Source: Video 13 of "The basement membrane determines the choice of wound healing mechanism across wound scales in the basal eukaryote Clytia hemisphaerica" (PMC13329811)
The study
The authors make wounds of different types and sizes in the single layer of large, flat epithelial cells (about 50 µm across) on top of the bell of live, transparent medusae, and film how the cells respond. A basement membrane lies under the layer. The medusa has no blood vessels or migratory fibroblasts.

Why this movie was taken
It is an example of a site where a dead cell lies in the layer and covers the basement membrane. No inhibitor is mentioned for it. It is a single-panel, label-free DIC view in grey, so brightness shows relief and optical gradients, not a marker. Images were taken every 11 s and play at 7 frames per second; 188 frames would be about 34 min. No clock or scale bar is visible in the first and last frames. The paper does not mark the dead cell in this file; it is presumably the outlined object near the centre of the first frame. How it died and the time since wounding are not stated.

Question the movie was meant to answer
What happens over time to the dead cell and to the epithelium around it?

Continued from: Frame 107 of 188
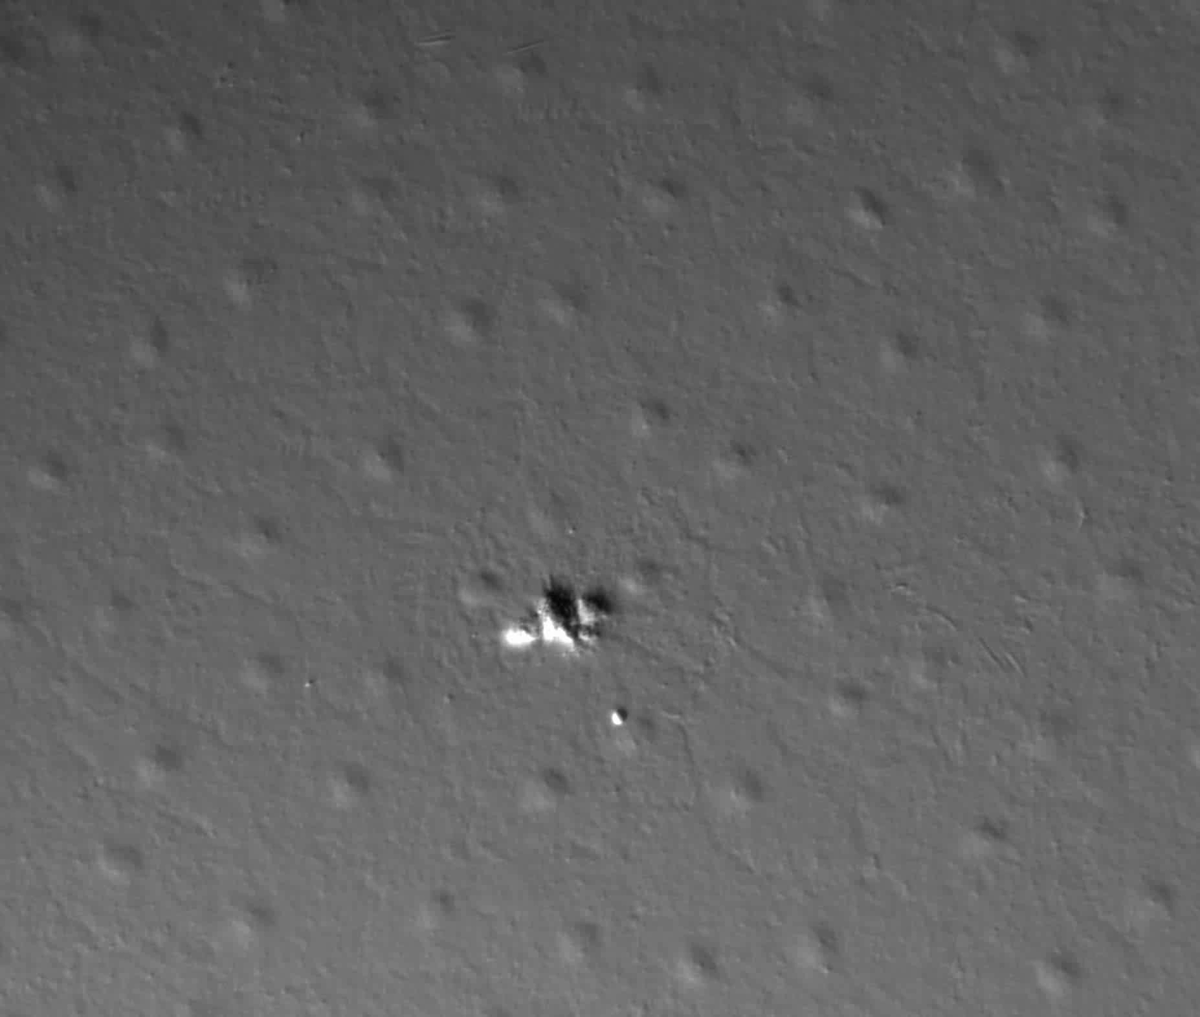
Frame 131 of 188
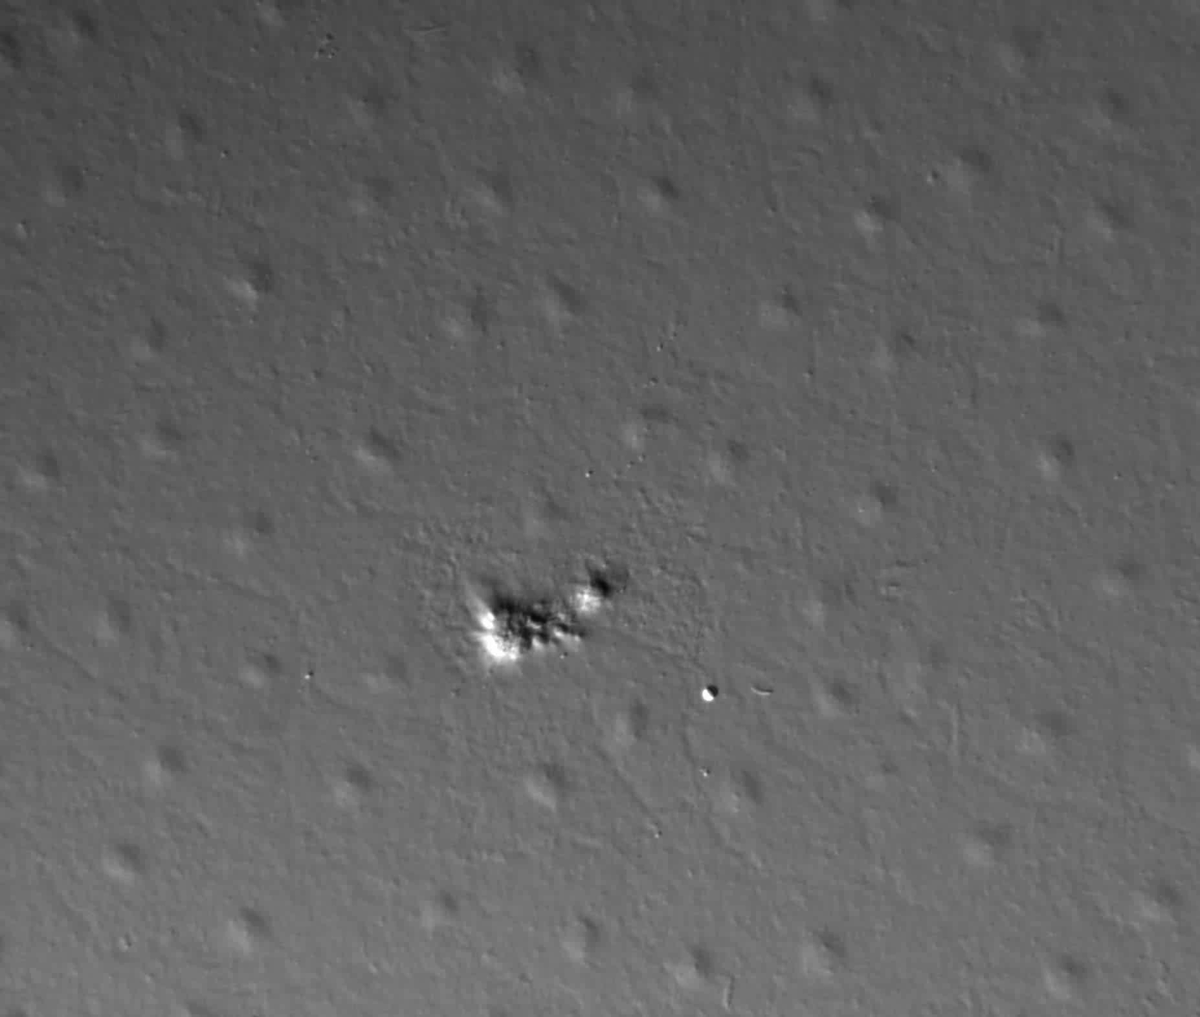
The corpse is loosening into a longer, coarse-grained band rather than splitting cleanly. Over nominally four and a half minutes it lengthens by about a third: one end creeps outward, two clumps merge, and the third becomes an end lobe still joined by a granular bridge. Its outline now covers clearly more of the layer than the compact mound did. Loss of membrane cohesion could spread the debris, and neighbours pulling or pushing beneath could stretch it.

The nucleus nearest the end lobe comes to lie at its edge, partly because the lobe itself spreads that way, while its opposite partner holds still as debris reaches it. Others on the lobe's side and beyond edge inward slightly; distant ones do not. This fits an uneven pull from nearby cells, perhaps reflected in the pebbled texture now on both flanks, though focus affects its clarity.

The bead and streak travel sideways at matching speed, still in step, as the tissue creeps beneath the coverslip. The creeping end of the band goes the opposite way, so drag from the coverslip is unlikely to be stretching it. Closure beneath the corpse remains unseen, with no lamellipodium resolved.

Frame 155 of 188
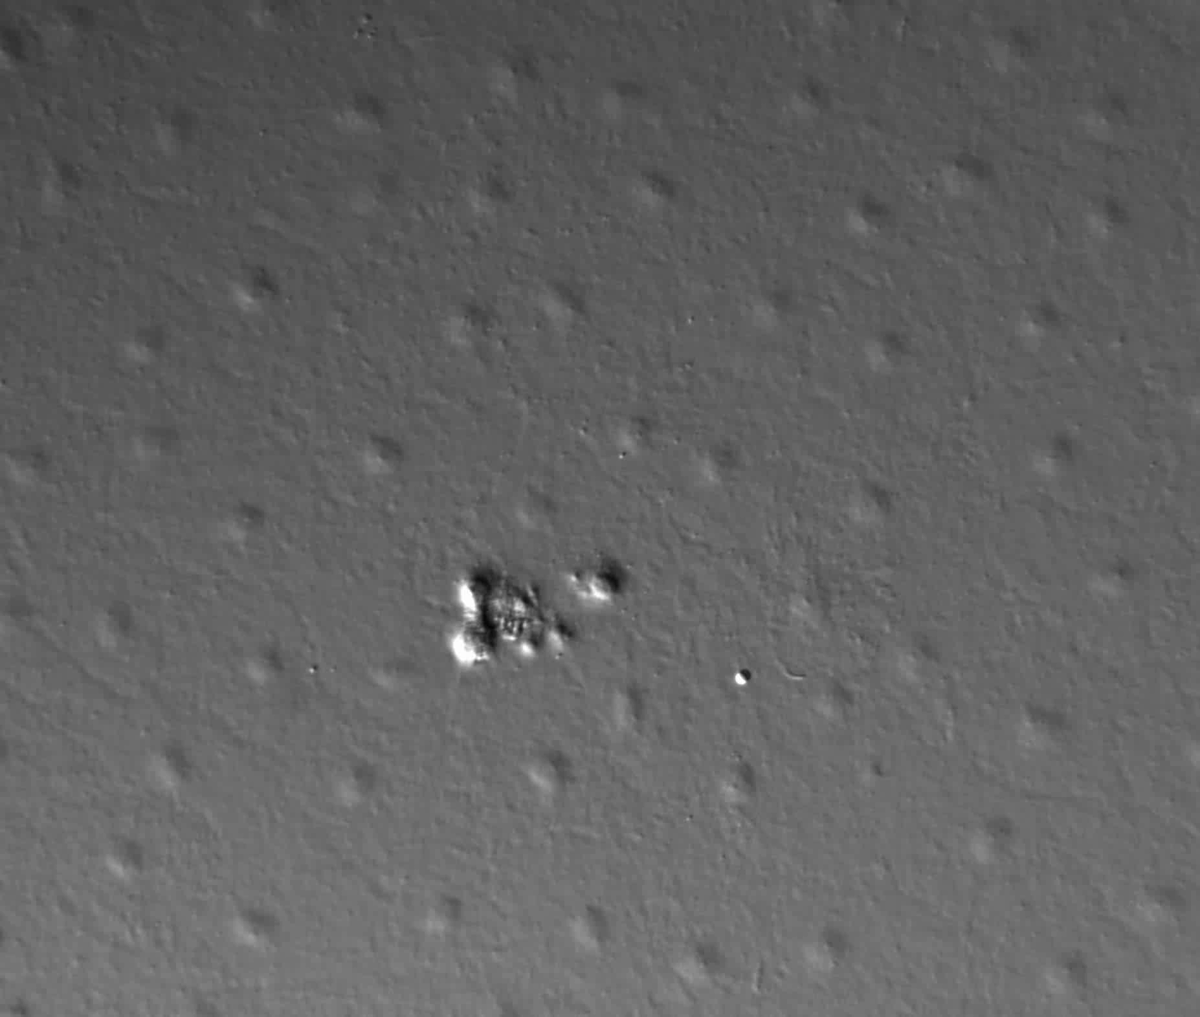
The remains now split into two, and the gap between them probably exposes epithelium already closed beneath. In the first two minutes or so the granular bridge thins and parts; the end lobe stays almost in place while the main clump withdraws and, over the rest of the nominal four and a half minutes, broadens crosswise into knobbly lumps. So the band I described as not splitting cleanly was a transient stage. The uncovered surface is smooth and continuous with the layer, with no step that would mark a cell edge, although DIC cannot exclude bare matrix.

Nuclei on the flank facing the bead move toward the site, the nearest by perhaps a fifth of the main clump's width, while distant ones stay nearly still. This supports uneven pulling or spreading by nearby cells, which may shear the debris apart above them. The pebbled texture fades, as if tension smoothed the folds, though a focus shift could also hide it.

The bead and streak keep drifting away together, and the debris remains at the site.

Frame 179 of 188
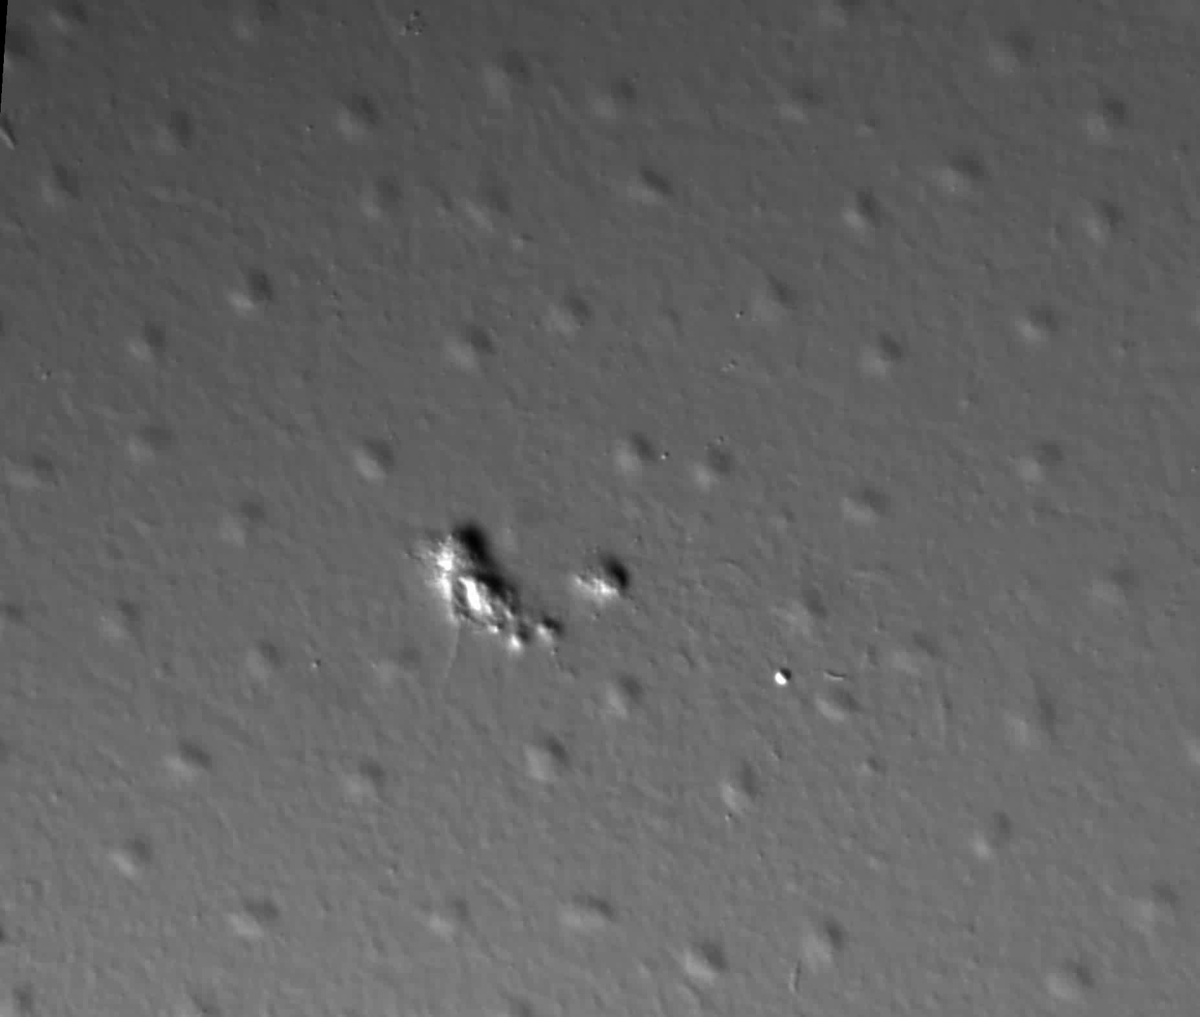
The remains are now loose enough to be reshaped as a whole, while nearby cells keep drawing in. Over nominally four and a half minutes, a rounded lump slides along one side of the main clump and swells at the opposite corner, leaving an oblique, ragged band. The small lobe barely moves, so parts of the corpse are probably held differently, by adhesion below or sticky debris. The clump's sideways shift runs against the bead's, so drag from the coverslip is unlikely to drive the swing; uneven pulling from the tissue could.

The surface the lump leaves is smooth, with no visible hole or step, consistent with epithelium beneath. A thin line crosses it and extends outward; it was already faint and has become clearer. It may be a neighbours' border, a stretched fold or a tether to the debris.

One nearby nucleus moves steadily toward the site by roughly an eighth of the clump's length, and some on the opposite flank approach by less; distant nuclei shift little. Close pairs of nuclei facing each other across the site are now about a quarter to a third closer than when the footprint first began shrinking in small steps. This strengthens the case for local convergence, but no lamellipodium or final seal is resolved. The bead keeps moving away.

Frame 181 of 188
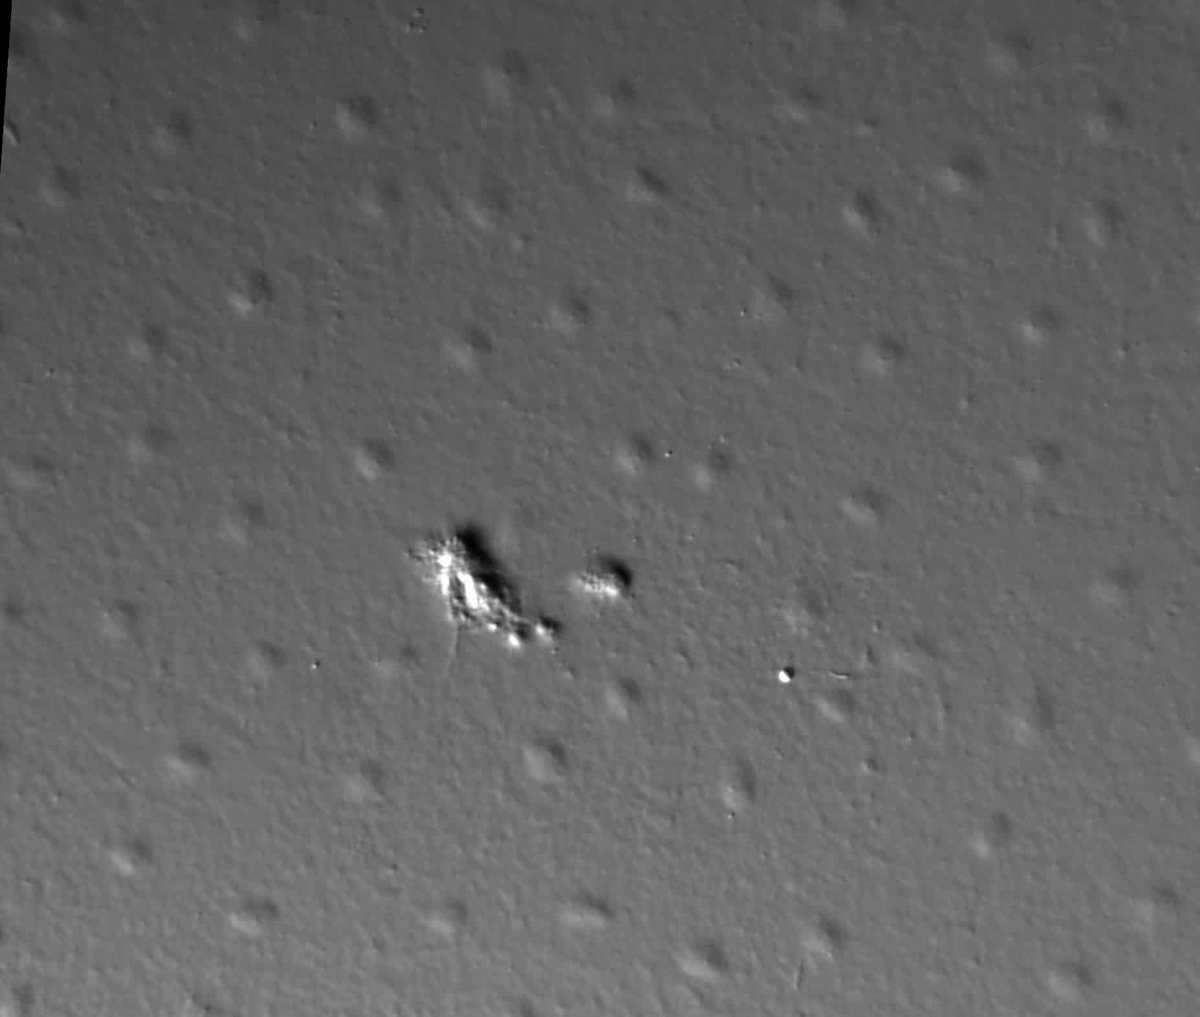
The remains of the corpse and the surrounding epithelium keep essentially the same arrangement over this nominal 22 s. The main clump stays oblique and ragged and the small lobe stays separate, so neither has come loose. Their shading and grain change, but fine texture sharpens across the layer too, so a focus shift is the likelier cause. The thin line running from the clump persists without lengthening. Nearby nuclei show no resolvable movement, as expected if local convergence is slow, and no lamellipodium appears.

The bead and several scattered specks shift slightly relative to the tissue, by about the same small amount as the image-alignment border. This again fits material stuck to the coverslip while the tissue creeps beneath it. The clump and lobe do not share that shift, so they still belong to the layer and not to the coverslip.

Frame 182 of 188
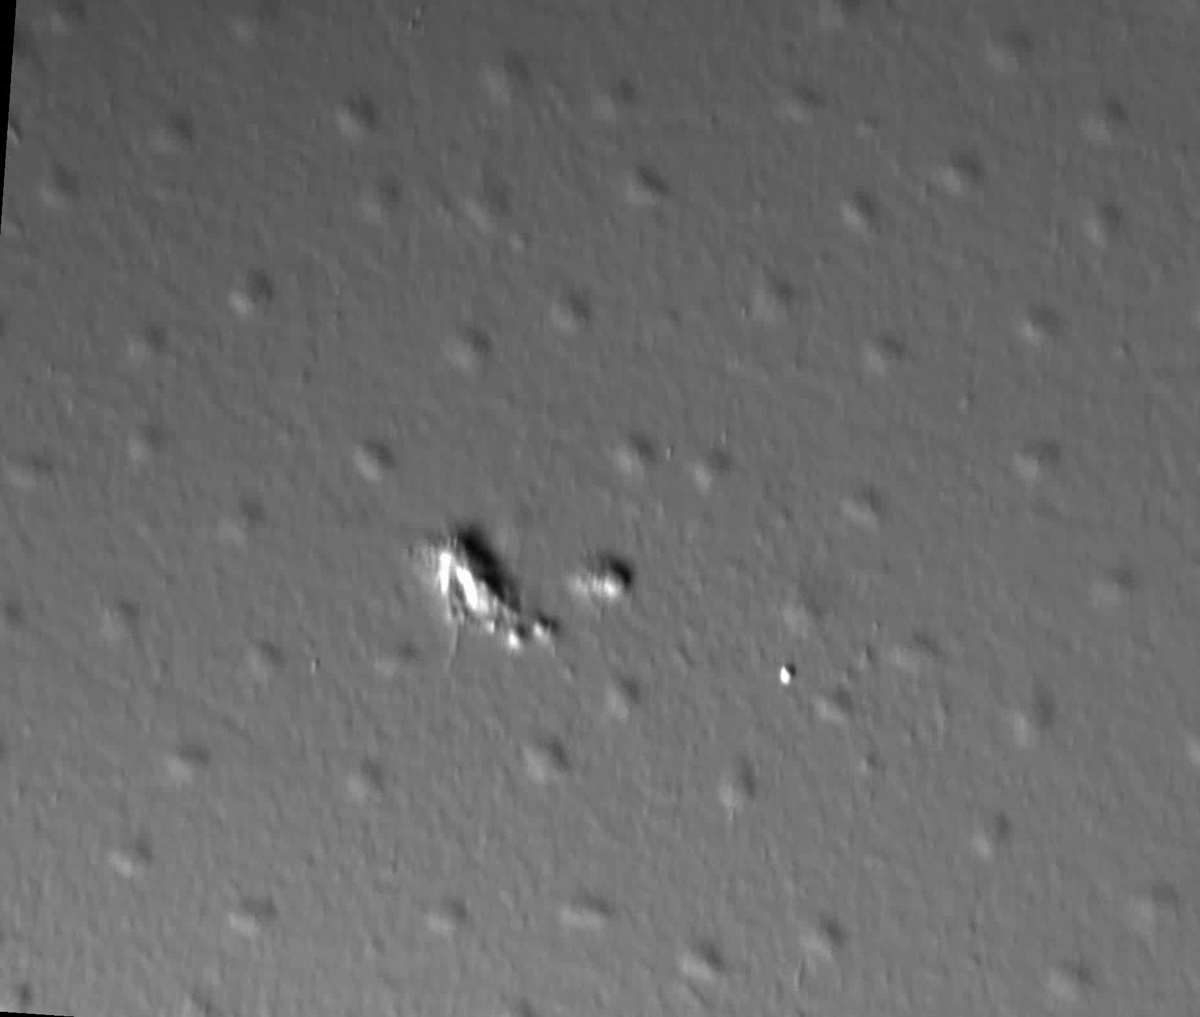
The corpse's remains and the epithelium around them hold the same arrangement over this nominal 11 s. The main clump keeps its oblique outline, the small lobe stays separate, and nearby nuclei show no resolvable movement, so any drawing-in by the neighbours is too slow to detect in one step. The clump's ragged end looks smoother, but fine grain fades across the whole layer at once, so this is blur and not the debris being packed or cleared.

The thin line running from the clump keeps its course and length despite the blur. It is therefore probably a real border, fold or tether, though this frame does not tell us which. The smooth surface between the two pieces still shows no step or opening, which remains consistent with living cells beneath, but neither a final seal nor a lamellipodium can be seen.

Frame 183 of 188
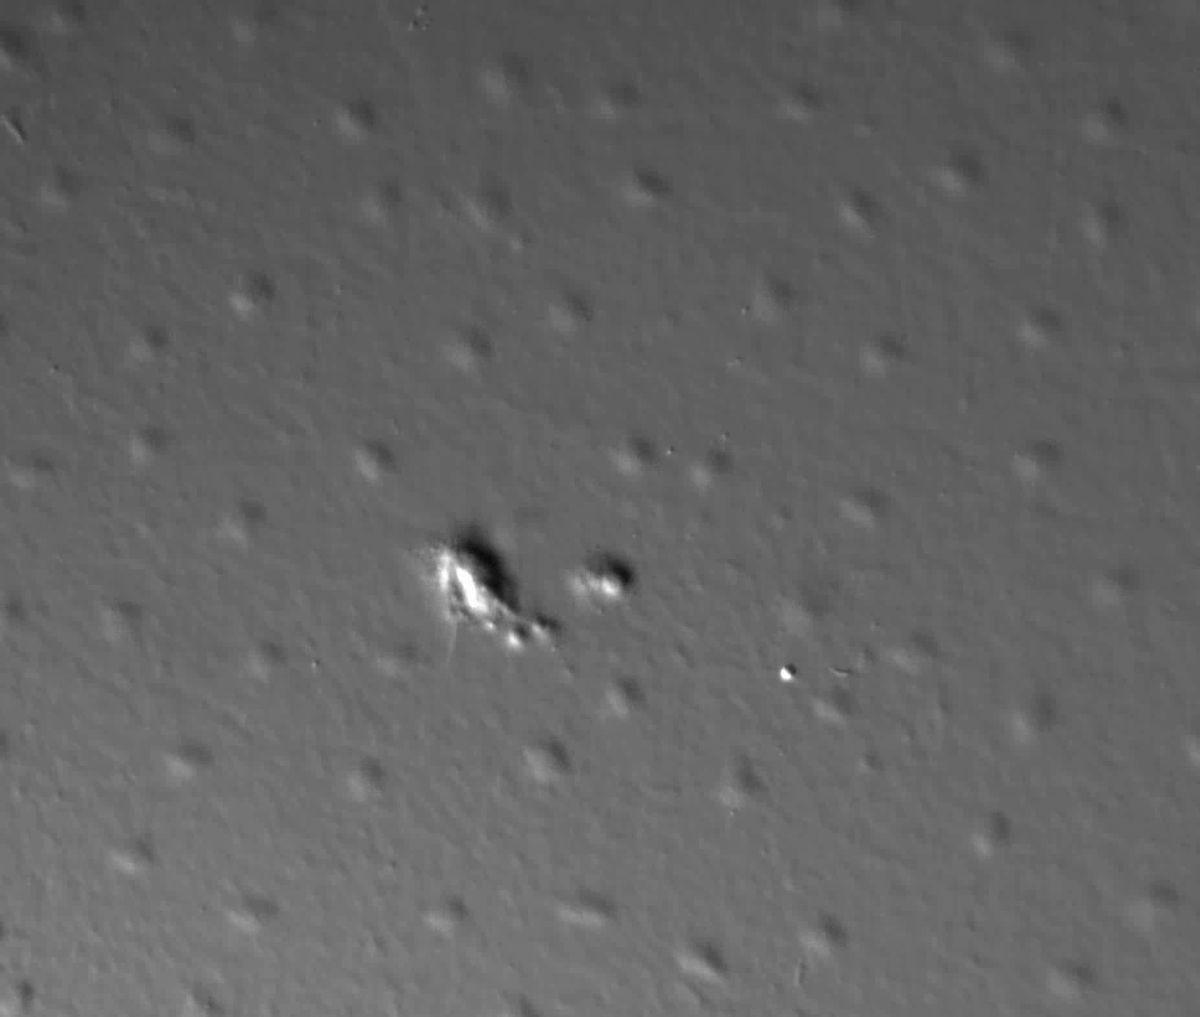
The corpse's remains and the layer around them are essentially unchanged over this nominal 11 s. The main clump keeps its oblique band and beaded tail, the small lobe stays separate, and the thin line from the clump holds its course, though fainter. Shading on the clump's far flank looks broader and rounder, but its edges soften too, so this is more likely defocus than debris swelling or heaping up.

The imaged field jumps again, and the nuclei and both pieces of the corpse stay in register, but so does the detached bead, so the jump itself does not show how firmly anything is held. The bead and nearby specks look crisper as the clump softens. They therefore probably lie at a different height, which fits material stuck to the coverslip. Nearby nuclei show no resolvable approach, and there is no lamellipodium or opening, so closure beneath remains an inference.

